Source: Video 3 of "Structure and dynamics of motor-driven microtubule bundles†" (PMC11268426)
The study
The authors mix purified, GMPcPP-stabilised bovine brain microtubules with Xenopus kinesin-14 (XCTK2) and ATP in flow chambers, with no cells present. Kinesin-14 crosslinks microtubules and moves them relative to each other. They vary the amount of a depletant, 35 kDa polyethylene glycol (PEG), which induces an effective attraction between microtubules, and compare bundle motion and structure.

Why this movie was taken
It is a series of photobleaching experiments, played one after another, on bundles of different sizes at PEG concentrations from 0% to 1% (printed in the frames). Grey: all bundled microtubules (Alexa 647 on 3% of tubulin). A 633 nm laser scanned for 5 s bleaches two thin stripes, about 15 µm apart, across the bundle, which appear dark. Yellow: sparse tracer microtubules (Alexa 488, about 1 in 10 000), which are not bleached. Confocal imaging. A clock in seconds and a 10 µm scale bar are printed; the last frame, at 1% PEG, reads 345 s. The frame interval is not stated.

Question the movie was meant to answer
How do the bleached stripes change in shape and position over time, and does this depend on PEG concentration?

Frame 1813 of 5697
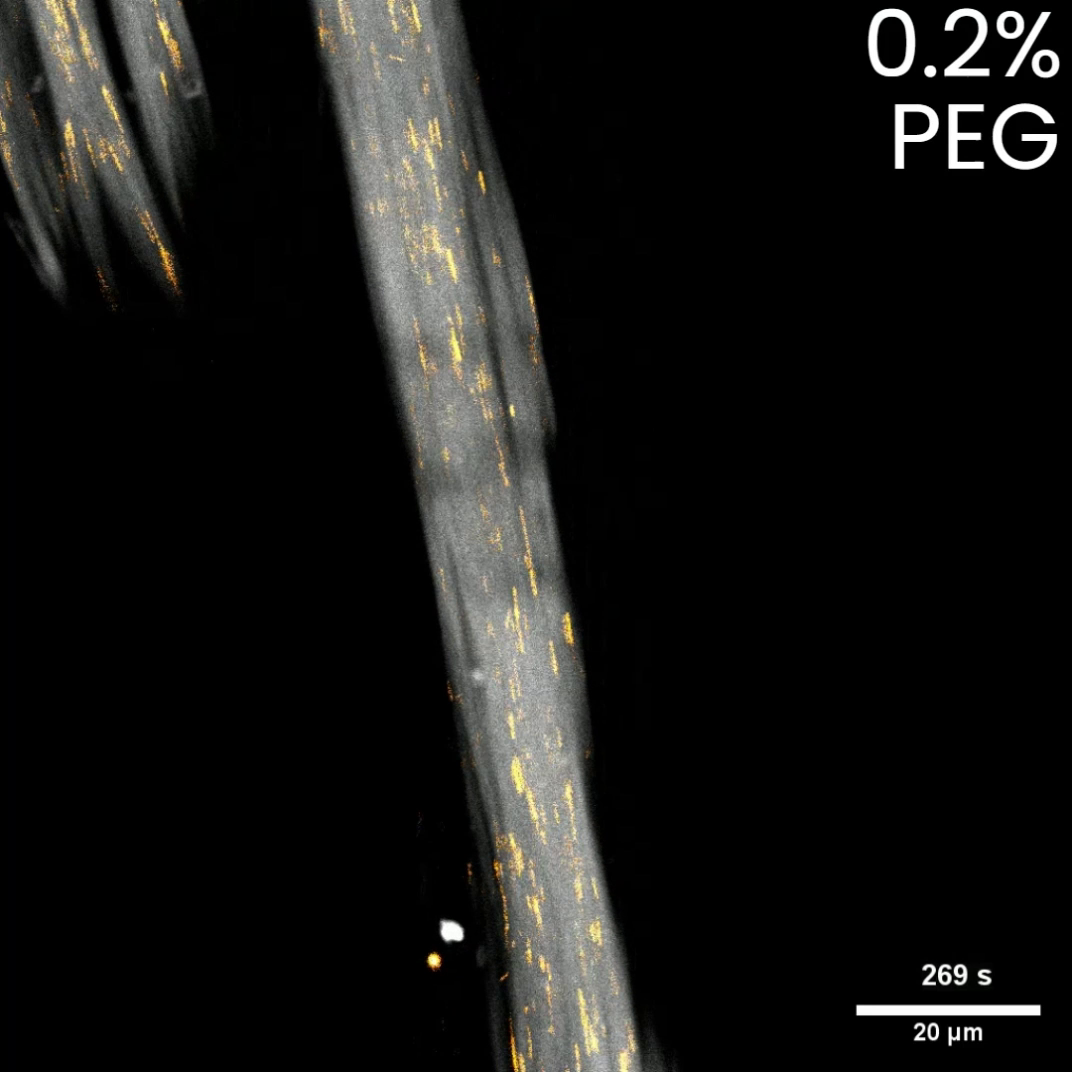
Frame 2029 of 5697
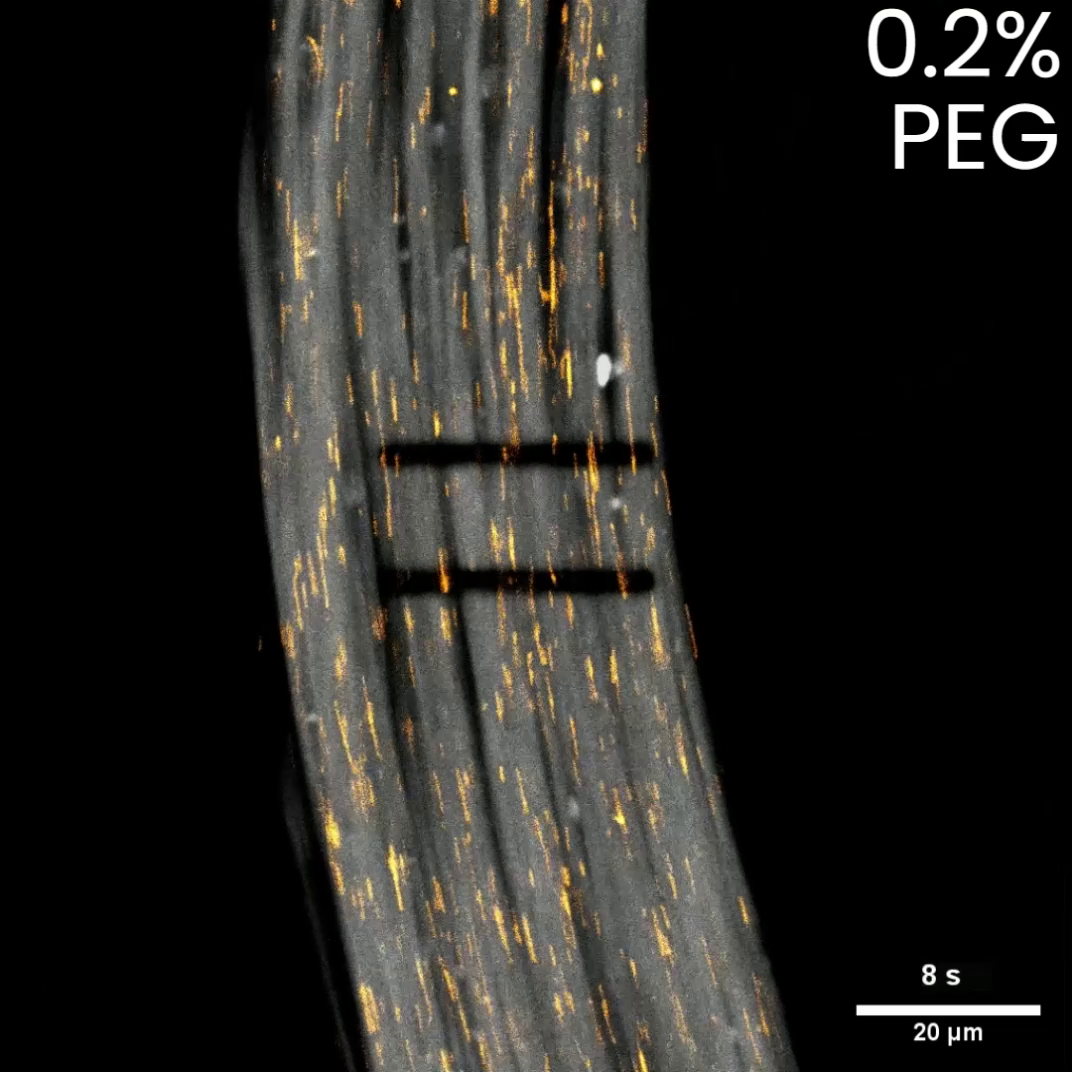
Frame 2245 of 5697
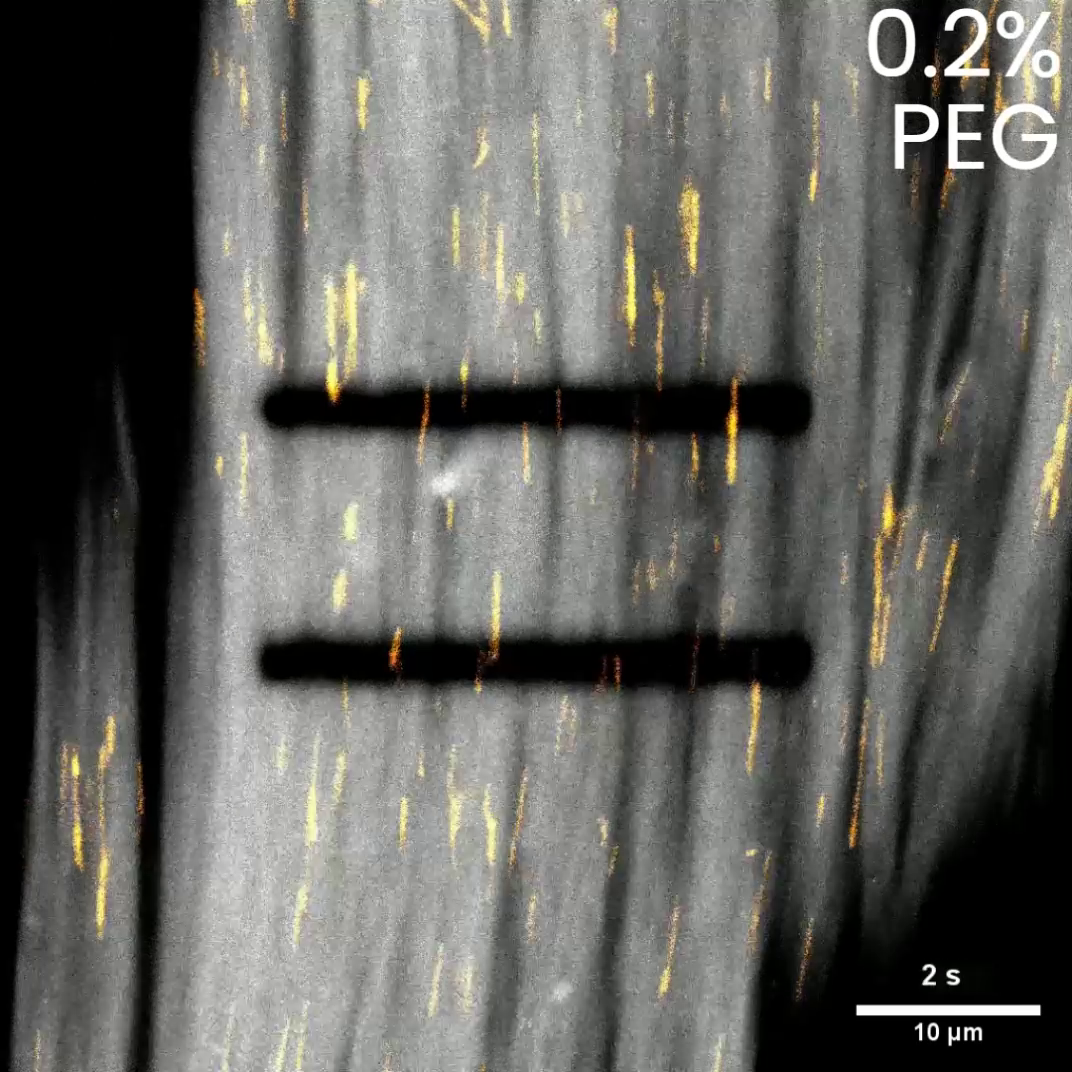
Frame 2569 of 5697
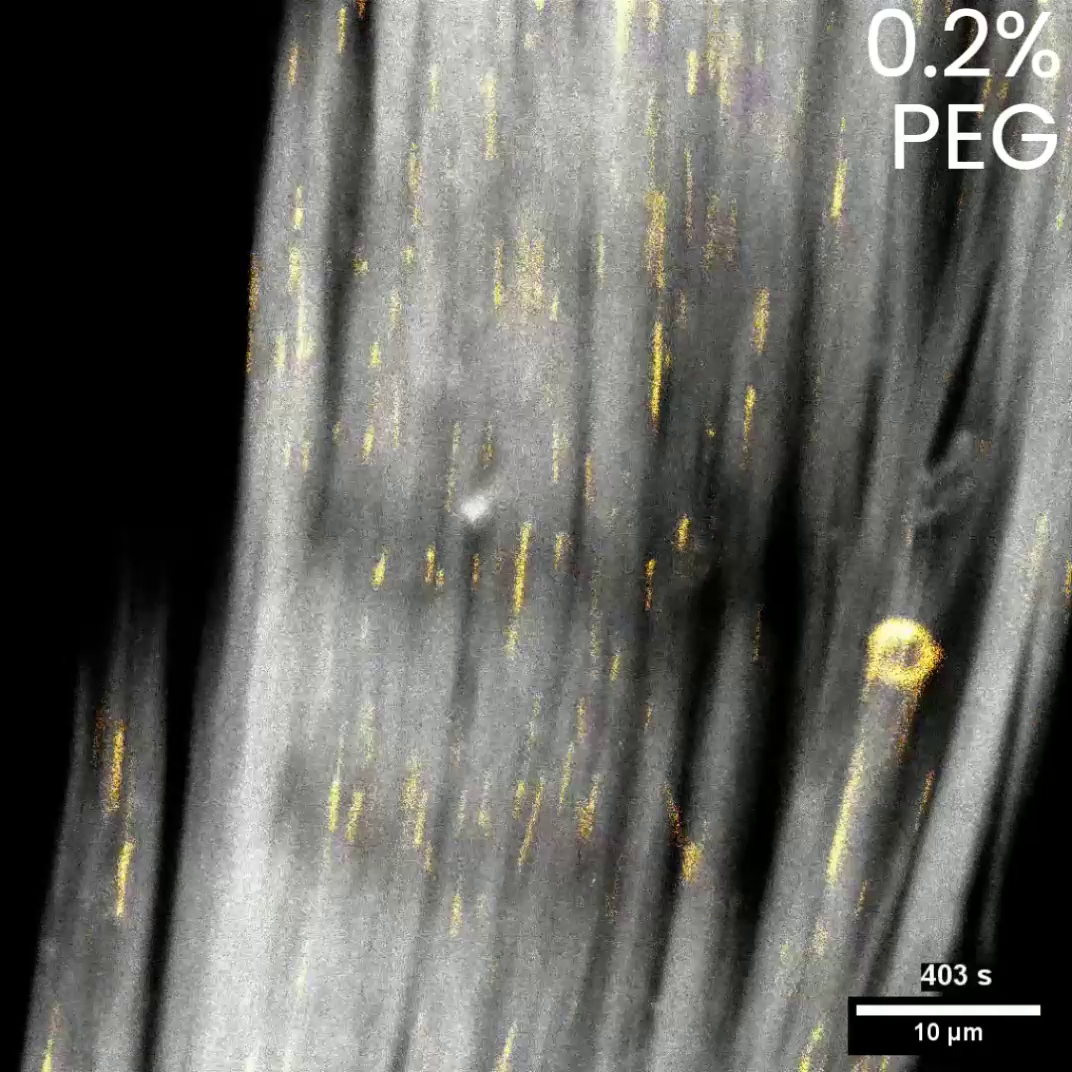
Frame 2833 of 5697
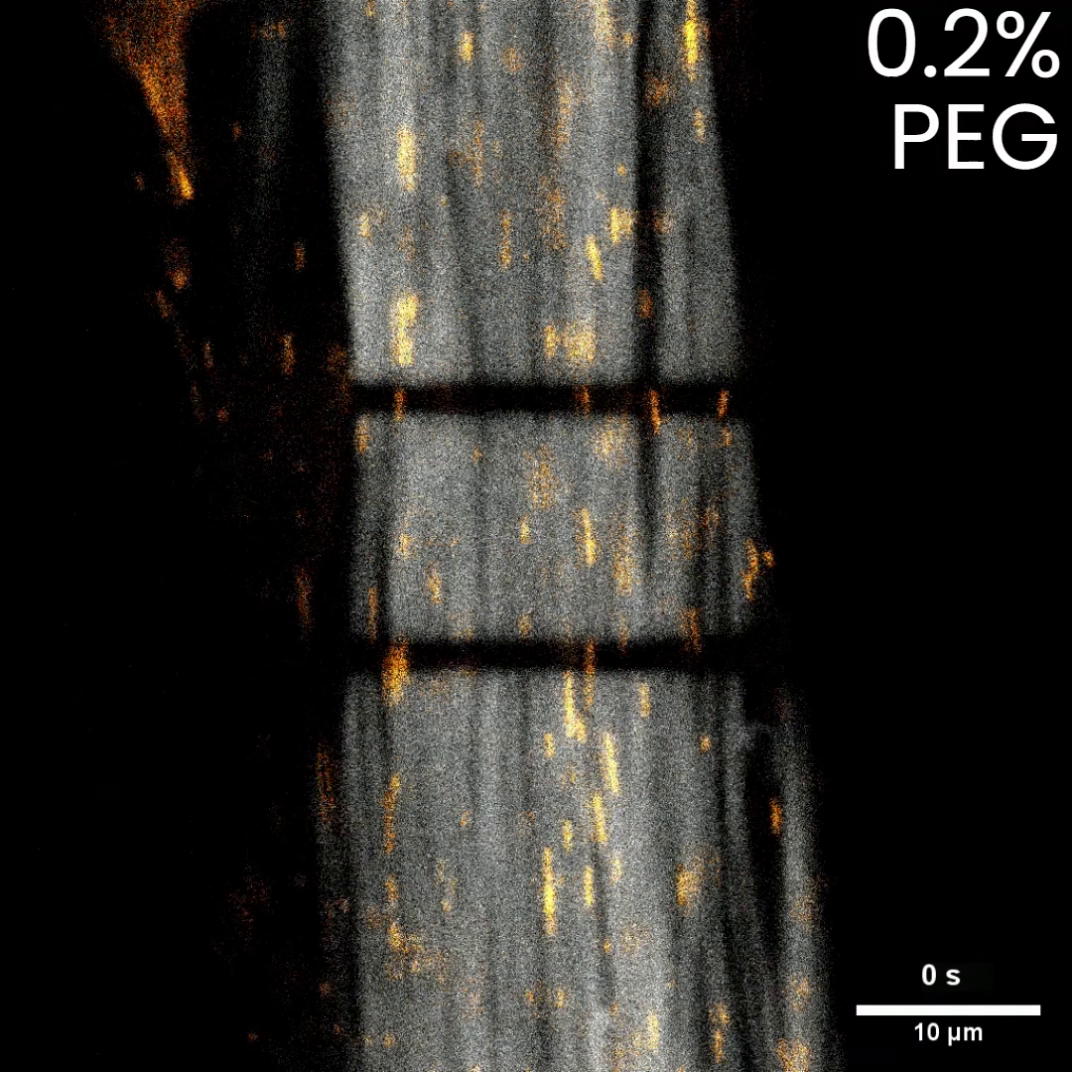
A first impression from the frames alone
Tracer-labelled arch closes into a ring that brightens and travels along its strand. Seen: the ring is small and faint at 243 s, bright and compact at 403 s, and has moved about 3–4 µm down the strand. That is about 20 nm/s by rough estimate, similar to how fast the downward line moves in the neighbouring bundle. Inference: the ring may ride on one polarity population while motors or depletion wind more filament onto it. A passive coil carried by flow would not necessarily match that speed.

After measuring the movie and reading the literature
Bright ring is probably a clump entering focus
A yellow arch that seems to close into a bright ring and travel along a microtubule strand is probably a rounded clump or coated sphere carried with the strand while its depth changes, rather than filaments being wound into a ring, but without depth images this could not be tested directly.

No z-stack exists for this clip, so the proposed cause is untested, and one measurement goes against it.

These are purified microtubules crosslinked and slid by kinesin-14. Beside the very broad 0.2% PEG bundle, a narrow strand carries a yellow object that the first reader took for tracer filaments closing into a ring. It is a single event.

Seen: a faint cap by 26-40 s, a lower chord at 147-197 s, a closed bright outline from about 232-270 s. Outer width stays between 3.6 and 4.3 µm; late compaction is about 10% in radius. Tracer signal in the disc rises from 86k at 147 s to 378k at 403 s.

The nearest control is one ring in a 0.3% clip lying off the bundle, with no strand through it. In 60 s it brightens, shrinks from 3.56 to 3.16 µm and fills, its hole/rim ratio rising from 0.37 to 0.91. So 2 of 2 hollow objects examined brighten and shrink somewhat, and one does so with no strand to wind. Round or clumped bright bodies appear in five other clips.

Against this reading, the hole/rim ratio of our object is flat (0.72-0.79 after 258 s); its dark area shrinks only by a threshold that depends on brightness. The early arch touches straight tracers. The main bundle shows no global defocus, and a solid disc in another clip does not change size.

The signal budget helps but does not decide. Between 147 and 403 s the disc gains 292k and the rest of the window loses 115k, so at most 39% of the gain can come from the window. Before 220 s, however, 60k of a 92k gain could be local, which leaves room for tracers jamming on a lodged body.

Travel is real: 16.8 nm/s, inside the 15.5-24.4 nm/s range of neighbouring tracers, all moving down. Early, the arch was slower (8.9 nm/s). This does not show riding on one polarity population.

The paper describes tubulin aggregates and tracer collections trapped in bundles and used as moving markers, and Fig. 2B shows a round body. It does not report a ring. Kinesin-14 loops are known for single microtubules (PMC7244531).

Best judgement: a carried, rounded clump coming into the optical section, about 60%; jamming of tracers about 20%; active winding about 12%. The first reader's winding inference is not supported, but not excluded.

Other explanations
(a) Jamming: tracers pile up and bend across a lodged body or blunt strand end, about 20%. For: the arch meets straight tracers; from 147 to 220 s the disc gains 92k and the rest of the window loses 60k, so most of the early gain could be local; a transverse tracer ladder at a blunt strand end in one 0.3% clip. Against: later gain exceeds local loss. Untested: no single tracer was followed into the rim.

(b) Active winding by motors or depletion, about 12%. For: arch precedes ring, flat hole/rim ratio, about 10% compaction. Against: brightening and shrinking in 1 of 1 off-bundle ring without a strand; 39% ceiling on supply from the window. Untested: ATP-free control and PEG series for this object are not available.

(c) Riding on one polarity population: not separable. The late ring speed lies within the 15.5-24.4 nm/s range of neighbours, and no upward tracer was resolved on its strand. Early, the arch was slower (8.9) than nearby tracers, which speaks against rigid carriage at that stage, unless the visible edge moved as the section changed.

(d) Display gain or splice, about 3%: tracer mean outside the ring 5.28 to 5.51, even clock. Remaining about 5%: unknown.

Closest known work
PMC11268426 (source, opened): tubulin aggregates and tracer collections trapped in bundles and moving with them. Same class of object and transport; no mention of an apparent closing ring.

PMC7244531 (opened, selected passages): kinesin-14 Ncd torque bends a long microtubule into a loop that coils. Same motor family; differs in single filaments on glass and in showing real loops, not a bright ring of nearly constant size.

Search abstracts only, not opened: PMC4379470 (microtubule teardrops under flow), PMC9730755 (kinesin-1 bundle bending), PMC2194920 (taxol crystals that bind fluorescent tubulin).

Left as new: only the untested possibility that tracers form a hoop on a lodged body; one event.

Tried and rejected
Speed match as a test of motor-driven riding: not informative. Centre-speed fit with frames before 2431 (24.7 nm/s): rejected, only the upper arch was segmented. Doubling of main-bundle grey as refocusing: rejected, the box held a recovering bleach stripe; outside it grey is steady or falls. Dark-area filling as independent evidence: downgraded, it depends on a fixed threshold; the hole/rim ratio is flat. 0.3% ring rows after frame 3121 and the bead row at frame 2001 in a check: other objects, dropped. Right-flank speed at 124-243 s (3.5 nm/s, quartiles -7.1 to 6.2) and far-right strand in the same window (6.7): unstable correlation, not used. Sampled frames of Videos 2 and 4: no ring seen. Brightfield Video 1 not opened. Searches in checks gave no ring in kinesin-14 bundles.

